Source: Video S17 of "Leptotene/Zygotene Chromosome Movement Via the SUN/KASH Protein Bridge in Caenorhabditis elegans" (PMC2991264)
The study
The authors film GFP-tagged SUN-1, an inner nuclear envelope protein, in germ cell nuclei in early meiotic prophase (leptotene/zygotene, the gonad's "transition zone") of adult hermaphrodites immobilised with levamisole. They track the SUN-1::GFP aggregates (small foci and larger patches, taken to mark chromosome end attachments) in wild type and in meiotic mutants.

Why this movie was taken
Spo-11(me44) mutants lack the enzyme that makes the programmed meiotic DNA double-strand breaks. Here 2-day-old spo-11 adults were given gamma-irradiation to introduce breaks artificially, and filmed 2 h later. Only SUN-1::GFP is shown (white on black); chromatin is not labelled. Three panels side by side show three enlarged, independent nuclei. Each frame should be a maximum projection of optical sections 1 µm apart. The methods give one stack every 5 s for 15 min, but the file has about 90 frames, so the interval between its frames is uncertain. No clock is printed. Scale bar (first panel) 2 µm.

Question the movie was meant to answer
How do SUN-1 aggregates look and behave over time in spo-11 nuclei after irradiation-induced breaks?

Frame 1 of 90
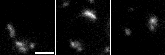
These germ cell nuclei are in early meiosis, when each chromosome must find its homologous partner. From other work in *C. elegans*, one end of each chromosome, the pairing centre, attaches to the nuclear envelope, where SUN-1 in the inner membrane binds ZYG-12 in the outer membrane. ZYG-12 engages dynein on cytoplasmic microtubules, so motor force crosses the envelope and drags chromosome ends along it. SUN-1 gathers at loaded attachments: small foci are thought to mark single ends, and patches above about 1.1 µm several ends together (PMC3649994). Worms pair and synapse homologues without SPO-11 breaks, so the experiment asks whether adding breaks by irradiation alters how aggregates form, merge, separate or persist.

Two hours after irradiation, SUN-1 is clearly aggregated in all three nuclei. The first has an elongated patch, a broader lumpy one and a small focus beside it; the second has an intense curved patch about 1.5 µm long, probably following the envelope, plus a dimmer one opposite; the third has a two-lobed patch, a separate focus and a faint third one. Signals at the panel edges may belong to neighbouring nuclei. With twelve chromosomes and so few aggregates, the patches probably each hold several ends. The attachment machinery is therefore assembled with breaks presumably present, but one frame cannot show whether it is moving.

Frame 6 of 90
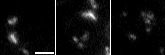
The attachments are mobile: SUN-1 aggregates slide, join and come apart within five frame intervals, so the machinery is not merely assembled but probably under dynein pull. In the first nucleus, the small focus joins the broad patch, which stretches and travels about 1 µm. It ends as a compact, brighter patch, with a smaller aggregate left behind. The upper patch rounds up and shifts the same way, so some of this travel could be rotation or drift of the whole nucleus; the joining and separating cannot.

In the second nucleus, the intense patch barely moves while the dimmer one opens into about three foci, arguing that ends are held and released locally. In the third, the two-lobed patch spreads into several lobes, and a faint focus appears apart from it, then approaches.

The patches therefore look like temporary gatherings of ends, which could let chromosomes sample partners. Mobility clearly persists with breaks presumably present, but without unirradiated nuclei I cannot say whether breaks changed it.

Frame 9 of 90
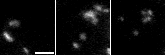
The attachments keep regrouping, and their movements within a nucleus are uncoordinated, which favours separate pulls on individual ends or groups over rotation or drift of the whole nucleus. In the first nucleus, the two large patches shift in opposite directions while the small aggregate hardly moves. The lower patch slides about 0.5 µm, mostly in one frame interval, and its gap to the small aggregate widens. The upper patch condenses into one bright spot, then spreads again, so its ends probably stay neighbours without being locked together.

In the second nucleus, the three foci line up and become two, probably by fusion. The intense patch holds position but broadens and dims, perhaps as its ends loosen, although a shift in depth could contribute. In the third, the lobed patch separates into subgroups and then gathers again, with the trailing focus drawn in; the faint focus on the opposite side shifts separately by about 0.5 µm.

Joining and release are therefore reversible here, as expected if ends repeatedly meet and part.

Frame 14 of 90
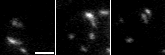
The attachments now show bursts, pauses and a reversal, as if several pulls compete on each group of ends. In the first nucleus, the lower patch first jumps about 0.8 µm further from the small aggregate, then stretches, dims and travels back more than 1 µm, almost touching it. The other two aggregates hardly move, so this is not nuclear rotation. Dynein probably engages differently oriented microtubules in turn, although elastic recoil of chromatin could add to the return. The dimming fits SUN-1 spreading out as the gathered ends are strung along the envelope.

In the second nucleus, the intense patch condenses again, leaving a tail. The supposedly fused foci reopen, so that union was loose or only overlap. Three separate foci result; the one near the tail either came off it or crossed over from the pair.

In the third, the patch resolves into two adjoining lobes that stay together, while the separate focus slides about 1 µm away, mostly within two intervals, then stalls.

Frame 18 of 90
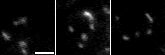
Ends that had gathered are now released, and some change groups. In the first nucleus, the lower patch compacts, then stretches over two intervals into a string more than 2 µm long and divides in the next. One part stays on the far side while the other reaches the small aggregate, about 2 µm away. This probably transfers ends from one group to another, the kind of exchange that would let chromosomes test successive partners. Stretching ahead of an abrupt separation suggests opposing pulls on ends held together until their connection yields. The upper patch also extends into two lobes with a thin bridge.

In the third nucleus, the lobed patch regathers, then appears to shed a focus, and one interval later its lower lobe jumps nearly 1 µm away, leaving a short rod.

In the second nucleus, the tail nearly separates from the intense patch. Shedding is thus a plausible source for the earlier extra focus, which now moves away toward a neighbour.

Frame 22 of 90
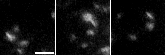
Ends released earlier are being recaptured, so release does not commit them to one new group. In the third nucleus, the displaced lobe and the rod extend toward each other, touch, then remain as adjoining patches. The shed focus speeds up as it approaches that lobe and is absorbed, leaving a larger patch. The separate focus creeps about 0.8 µm the same way at a nearly even pace, unlike the jumps elsewhere.

In the first nucleus, the far-side patch stretches about 1 µm in one interval back to the group it split from, stays in contact briefly, then partly withdraws. The upper patch rounds up, then largely disappears within one interval, leaving only a small focus. The far-side patch, which had carried about as much signal as the upper one, roughly doubles at the same moment after allowing for a brighter frame. Most of the upper patch's ends therefore probably joined it in a single move.

In the second nucleus, a pair of foci merges, then one part jumps about 1 µm to the tail. This directly shows crossing between groups, weakening my preference for shedding. The intense patch broadens and dims.

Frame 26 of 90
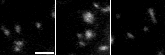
Ends pass between groups by both routes now: direct stretching across a gap and release of a small focus that is captured elsewhere. In the second nucleus, the tail leaves the intense patch, appears briefly as a separate focus, then joins the middle patch, which enlarges and brightens. This restores shedding as a real route alongside crossing from the pair. Two lesser foci also close in on that patch, while the intense patch becomes compact.

In the first nucleus, the far-side patch stretches into a continuous bridge to the lower group, which breaks one interval later. A dim focus splits off beside it, and the small focus already there apparently runs about 1.4 µm in the next interval, then slows, probably under a brief, strong dynein pull.

In the third, the recaptured patch mostly merges into the rod, which lengthens and dims as if its ends are being strung out. A remaining focus moves about 0.5 µm toward the stalled separate focus, then turns back without joining, so proximity does not guarantee capture.

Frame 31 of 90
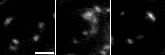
The attachments show both outcomes of an encounter here: exchange through a bridge, and contact that fails. In the second nucleus, the middle patch takes in a neighbouring focus, then stretches over about three intervals toward the intense patch until a continuous SUN-1 arc joins them. The intense patch broadens, so ends may be passing along the bridge, although projection could make separate aggregates look joined. The absorbed focus then partly re-emerges, so its union was loose.

In the first nucleus, the middle focus moves almost onto the lower group, then veers away dim and stretched. One interval later a compact, bright focus lies about 1.5 µm further along, probably the same one, halted and regathered after a strong dynein pull.

In the third, the strung-out rod shortens and brightens almost in place, showing its ends stayed associated. The focus that had turned back now jumps about 1 µm to the stalled one and lingers beside it, but does not fuse before that partner slides off. Brief proximity was therefore not the only obstacle to capture.

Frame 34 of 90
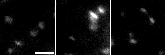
Gathered ends follow opposite courses here: one group condenses while another is pulled apart. In the second nucleus, the broad patch at one end of the SUN-1 arc first resolves into two concentrations, then becomes a compact, bright patch one interval later. The dim remainder of the arc stays attached and shortens by about 0.4 µm, so the bridge probably draws ends together rather than breaking. The re-emerged focus disappears beside the arc, perhaps recaptured. An aggregate in the adjacent nucleus brightens simultaneously, so a change in focus may exaggerate the condensation.

In the third nucleus, the rod holds for one interval, stretches to about 1.6 µm in the next, then parts into two foci with a faint connection. Its ends' association was therefore persistent but not permanent, and probably yielded to opposing pulls. Across the nucleus, the partner that had slid off stays nearly in place while the dimmer focus sweeps about 1.3 µm past it in two intervals, staying close but still separate.

In the first nucleus, the lower group opens from about 0.7 to 1.2 µm, while the halted focus creeps back about 0.6 µm and dims.

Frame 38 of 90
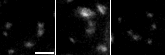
Connections between gathered ends now yield under tension. In the second nucleus, the condensed patch loosens within one interval, while its dim arc lengthens from about 2 to 2.6 µm. The arc holds for three intervals, then breaks as the patch jumps about 0.6 µm away. I was wrong that this bridge was drawing ends together: it was probably being pulled from both sides, as with the earlier slow stretch and abrupt split.

In the third nucleus, the two foci from the rod first rejoin as a thin strand of about 2 µm, then resolve into three foci, one now about 1.6 µm from its neighbour. That string therefore held at least three separable attachments. The pair that had stayed apart briefly joins, reopens, then draws closer again.

In the first nucleus, the halted focus merges with the small focus that had run across the nucleus earlier, but two touching lobes soon reappear. One half of the lower group runs about 1 µm away, then stalls. The patch on the opposite side apparently sheds a small focus.

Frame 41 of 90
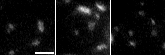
Small parts of a group can change neighbourhood without the whole group moving, so SUN-1 patches behave as loose collections of separately pulled attachments. In the second nucleus, the upper part of the dim two-part group disappears in one interval as the large bright patch next to it grows a tail toward that place. The tail swings outward and fades, and two intervals later a separate focus lies beside the patch, now compact again. One end, or a few, was probably captured briefly and released, although the patch could have extended its own ends. Across this nucleus, a small focus that had been still jumps about 0.9 µm.

In the third nucleus, the outlying focus from the former string jumps about 0.9 µm back toward its nearest former neighbour, dims and stops short, while the string's other two foci draw further apart. The unstable pair opposite stays close without joining.

In the first nucleus, the apparently shed focus is recaptured, and the two touching lobes opposite close into one patch. The lower group moves about 0.7 µm toward them in the last interval.

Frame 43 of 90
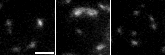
Ends gather and are pulled apart at almost the same time here, so joining a group does not end the competition between pulls. In the second nucleus, the large patch first stretches a broad tail to the dim group beneath it, while the recently released focus moves up against its edge. One interval later both have been drawn in, the dim group having travelled about 1.2 µm. The combined patch is already two lobes spanning nearly 3 µm, with a dim bridge between them. The incoming ends probably joined the nearer lobe while other ends were pulled the opposite way, although projection could hide remaining gaps.

In the third nucleus, a dim focus, probably the one that stopped short, moves about 0.7 µm and touches its neighbour, so failed capture can be retried.

In the first nucleus, the brightest patch condenses over two intervals while the one across the nucleus loosens into two dim lobes. The two lower aggregates converge from about 2.7 to 1.7 µm apart without meeting.

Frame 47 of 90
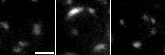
The gathered ends redistribute unevenly as their shared patch comes apart. In the second nucleus, one lobe nearly doubles its SUN-1 signal over two intervals while the other loses about two thirds and their sum hardly changes, so ends, or SUN-1 itself, probably passed along the bridge. The bright lobe then stretches along the envelope, the bridge fades, and a small separate focus remains about 1.8 µm away. Exchange and opposing pulls thus probably shared one connection.

In the third nucleus, the pair that had long stayed close without lasting union approaches, reopens, then becomes one brighter patch in the last interval, a capture after repeated failures. Elsewhere a focus travels about 1 µm toward two foci left from the former string, which close and reopen without taking it in.

In the first nucleus, the lower aggregates draw apart to about 2.2 µm, then one jumps about 1.2 µm to touch the other. The brightest patch meanwhile lengthens and dims, so its condensation was temporary, while the loosened patch opposite gathers and moves outward.

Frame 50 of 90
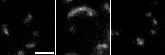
Separated ends rejoin here while a neighbouring group splits, so neither state is settled. In the second nucleus, the small focus and bright lobe reconnect within one interval, as a SUN-1 arc about 3 µm long. The arc persists for the next two intervals while its signal evens out, the brighter half falling from about five times to under twice the other, as expected if gathered ends are redistributed along the envelope. The earlier break was thus brief, or a dim link survived it. The last frame is darker in all three nuclei, so general dimming there need not mean SUN-1 loss.

In the first nucleus, the lengthened, formerly brightest patch divides abruptly: a part carrying about a third of its signal appears about 1.8 µm away within one interval, and in the next the remainder dims and moves back. The lower pair jumps about 0.9 µm together, then opens to about 1.4 µm, so ends can share a pull without staying joined.

In the third, the approaching focus touches the nearer of the string's two foci, then parts again: contact without lasting capture. The focus across the nucleus probably runs about 1.2 µm outward, mostly in two intervals.

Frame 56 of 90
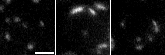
Long strings of gathered ends persist, then yield abruptly. In the second nucleus, the SUN-1 arc flexes but holds for five intervals, then splits in one into a patch and a short rod. Both are compact and bright, as if SUN-1 gathered back around two groups of ends once tension was released. A patch approaching the arc's outer side touches it just before the break, then separates; it probably belongs to a neighbouring nucleus, so this need not be exchange. A dim focus meanwhile runs about 1.5 µm over two intervals, then stalls.

In the first nucleus, the piece that had split off is itself pulled apart within one interval: much of it appears about 1 µm away toward the opposite side, leaving a dim focus. That dim focus and the remainder of the divided patch then meet as a thin string, which holds for about three frames before parting; they end about 1.9 µm apart. The lower pair closes again to about 0.7 µm, until one member leaves the imaged field.

In the third, the recently captured ends separate into two foci that stay apart, reversing that capture. Two foci across the nucleus join as a rod in the last interval.

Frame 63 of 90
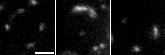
Capture now outpaces release in the first and third nuclei, so ends collect into fewer groups. In the third, a dim focus touches the rod, retreats about 0.7 µm as the rod stretches, then is apparently drawn in through a tail. The closely spaced pair opposite also closes into one bright patch, leaving three main groups where there were five. SUN-1 probably concentrates there because ends share a smaller stretch of envelope.

In the first nucleus, two foci join in one interval. The new patch later travels about 1.5 µm, stretching and leaving a faint remnant, so its ends are again being pulled apart. Meanwhile a dim focus extends toward the focus across the nucleus and disappears as that one enlarges, a probable capture.

In the second nucleus, the patch and rod rejoin as a continuous arc in one interval, reopen for several, then reform an arc. The earlier split was thus not a lasting release; ends may have stayed linked by something too dim to see, or simply met again.

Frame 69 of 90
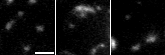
Groups of ends now travel by stretching and regathering. In the third nucleus, the rod broadens, then strings out into a bright leading lobe and a dim trailing one. The trailing part catches up by the last interval, shifting the whole group about 0.8 µm. Dynein probably pulls some ends ahead while others follow, perhaps because they are linked. The group opposite reopens into a main and a minor focus, so its earlier closure was temporary; the minor focus lies on the side facing the advancing rod, but the groups do not meet.

In the first nucleus, one focus jumps about 0.7 µm toward the faint remnant, which vanishes as that focus enlarges, a probable recapture. The focus across the nucleus dims while travelling about 0.9 µm, then returns and regathers, again suggesting competing pulls or elastic recoil.

In the second, the arc shortens without breaking, then bulges from its inner side. A focus still for four intervals runs about 1.3 µm in two. Pauses and bursts therefore persist.

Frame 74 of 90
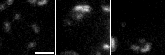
Close approach again proves insufficient for capture, as all three nuclei bring ends together without lasting union. In the third nucleus, the advancing group travels about 1 µm, a bright lobe ahead of a dim tail, nearly reaches the group opposite, then stalls. A dim focus appears between them, released from one or the other. A distant focus moves a similar distance in the same direction over the same intervals, so some of this travel could be nuclear rotation. The opposite group slips away and returns, however, so local pulls also act.

In the second nucleus, the arc's inner bulge strings out within one interval to the stationary focus, then withdraws to a lobe, leaving that focus behind, dimming. The rest of the arc stays a compact, bright rod, so only some of its ends were pulled out.

In the first, the lowest focus runs about 1 µm and partly returns, while two others close to about 1.4 µm without meeting.

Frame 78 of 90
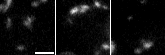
Released ends are recaptured in all three nuclei, though the receiving groups keep being pulled. In the first nucleus, the upper of the two foci that had failed to meet leaves that neighbour, runs about 0.9 µm across the nucleus and joins another focus as one broad patch in the last interval. Failing with one partner therefore does not prevent capture by the next. The neighbour it left opens briefly into two, then recloses, while the lowest focus runs about 1 µm over two intervals and slows.

In the third nucleus, the dim focus between the groups slides beside the larger one and is absorbed over the last two intervals. The groups themselves nearly touch, but remain distinct. A distant focus travels about 1 µm separately, which weakens rotation as the explanation.

In the second, the inner bulge is gradually drawn back into the rod, so those ends probably never fully left. The rod meanwhile resolves into two lobes, suggesting that regathering and opposing pulls coexist.

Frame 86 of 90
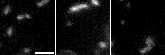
Approach finally becomes union in the third nucleus: the two groups that had remained distinct join into one rod within about three intervals. The focus I had called absorbed first comes out again, so that capture was loose. It moves about 0.5 µm away, then returns and is taken in by the new rod over two intervals. The combined group then curves, lengthens to about 2 µm and dims, probably because its ends are being strung out. A distant focus shuttles almost 1 µm out, back and out again, consistent with alternating dynein pulls or elastic recoil.

In the first nucleus, the newly joined patch loosens into an arch, then narrows to two lobes with a thin bridge, its union surviving so far. The neighbouring focus runs about 0.9 µm, creeps back while elongating, then moves out again.

In the second, the rod's two lobes close up without the group dividing. A faint focus moves about 0.7 µm away from it, then comes most of the way back, while most of the gathered ends stay put.

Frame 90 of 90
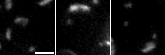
Attachments still gather and release as the movie ends, with no sign of settling into lasting groups. In the third nucleus, the strung-out group first opens at a bend, then regathers within one interval into a compact rod about 1.6 µm long. One interval later a small focus lies beside it, so at least one end was probably released from the new union.

In the first nucleus, the joined patch stretches again into two lobes with a thin bridge, then closes, so these ends resist repeated pulls. The neighbouring focus dims, then brightens after a shift of only about 0.3 µm, while the lowest focus runs about 0.6 µm over two intervals.

In the second nucleus, the rod again resolves into two bright lobes without dividing, and the faint focus beneath it hardly moves.

With irradiation-induced breaks presumably present, spo-11 attachments therefore remain mobile and their groupings reversible throughout; whether breaks altered their rate needs comparison with unirradiated nuclei.

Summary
In *C. elegans*, pairing centres attach to SUN-1/ZYG-12 bridges across the nuclear envelope, and dynein moves these along microtubules. Homologues could thus meet and be tested. No clock is printed. At 5 s per frame (about 7.5 min in all), step sizes give speeds close to published ones; at 10 s (15 min) they would be too slow. About 5 s is therefore likelier, but not certain.

SUN-1 was already aggregated at frame 1. By frame 6 aggregates were sliding, joining and separating. By frames 14–22 groups strung out, split and exchanged or recaptured foci, with pauses and jumps of about 1 µm. At 5 s such a jump is about 200 nm/s, near the 190 nm/s reported for dynein-dependent movement (PMC3649994). Neighbouring aggregates moved independently, which favours local pulls over nuclear rotation. Around frames 31–63 the second nucleus formed SUN-1 arcs that broke and reformed. By frame 63 foci had collected into fewer groups in the first and third nuclei, but release resumed. In the third nucleus two groups united by about frame 81, yet a small focus lay beside the new rod at frame 90.

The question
Partly answered. After irradiation, SUN-1 in these spo-11 nuclei forms foci and larger patches, rods or arcs that stay mobile and keep fusing and splitting. Frames 1–6 show early mobility, 14–22 stretching, division and recapture, 41–57 repeated joining and breaking, and 63–90 continued regrouping. The aggregates neither stop moving nor settle into fixed groups, so artificial breaks evidently do not abolish this behaviour.

This movie alone has no unirradiated nuclei, no break marker and only three nuclei. The companion unirradiated spo-11 movie (S16) shows similar patches and one-sided arcs. Typical steps are 0.14–0.21 µm per frame here, about 0.21 there, 0.18–0.22 with functional SUN-1::GFP (S2), but only about 0.07 in the SUN-1(G311V) mutant (S3). No large effect of breaks on mobility shows at this sample size; modest changes in speed, aggregate number or time joined could be missed. A review reports altered SUN-1 aggregate movement in spo-11 mutants (PMC6823321). Projection, uncertain timing and frame-to-frame brightness changes also limit measurement.

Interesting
1. Patches stretch into thin strings or arcs, sometimes hold for several frames, then part abruptly (frames 14–18, 34–38, 50–56). In the second nucleus, signal lost by one half of a stretched patch was gained by the other (frames 43–45). Ends may be linked, perhaps through chromatin or clustered SUN-1, until opposing pulls win. Stretching is clear; linkage is moderately likely. Image SUN-1 with pairing-centre proteins and chromatin, and reduce dynein.

2. Close contact often fails, and some foci later join another group or succeed on retry (frames 26–31, 74–86). One pair in the third nucleus stayed close from about frame 28, fused at 47 and separated again by 52. This could reflect partner testing, or merely separation in depth. I am unsure. Label one chromosome pair's pairing centres, image in 3D, and compare contact times for homologues and non-homologues.

3. The second nucleus keeps a large, bright group in one region of the envelope (frames 1, 63, 90), while the other two have more dispersed aggregates. Similar one-sided groups occur in unirradiated spo-11 nuclei, so added breaks are not required for them; meiotic stage or local microtubule organisation may matter. The difference is visible, its cause speculative. Track many staged nuclei with microtubule and RAD-51 markers across radiation doses.

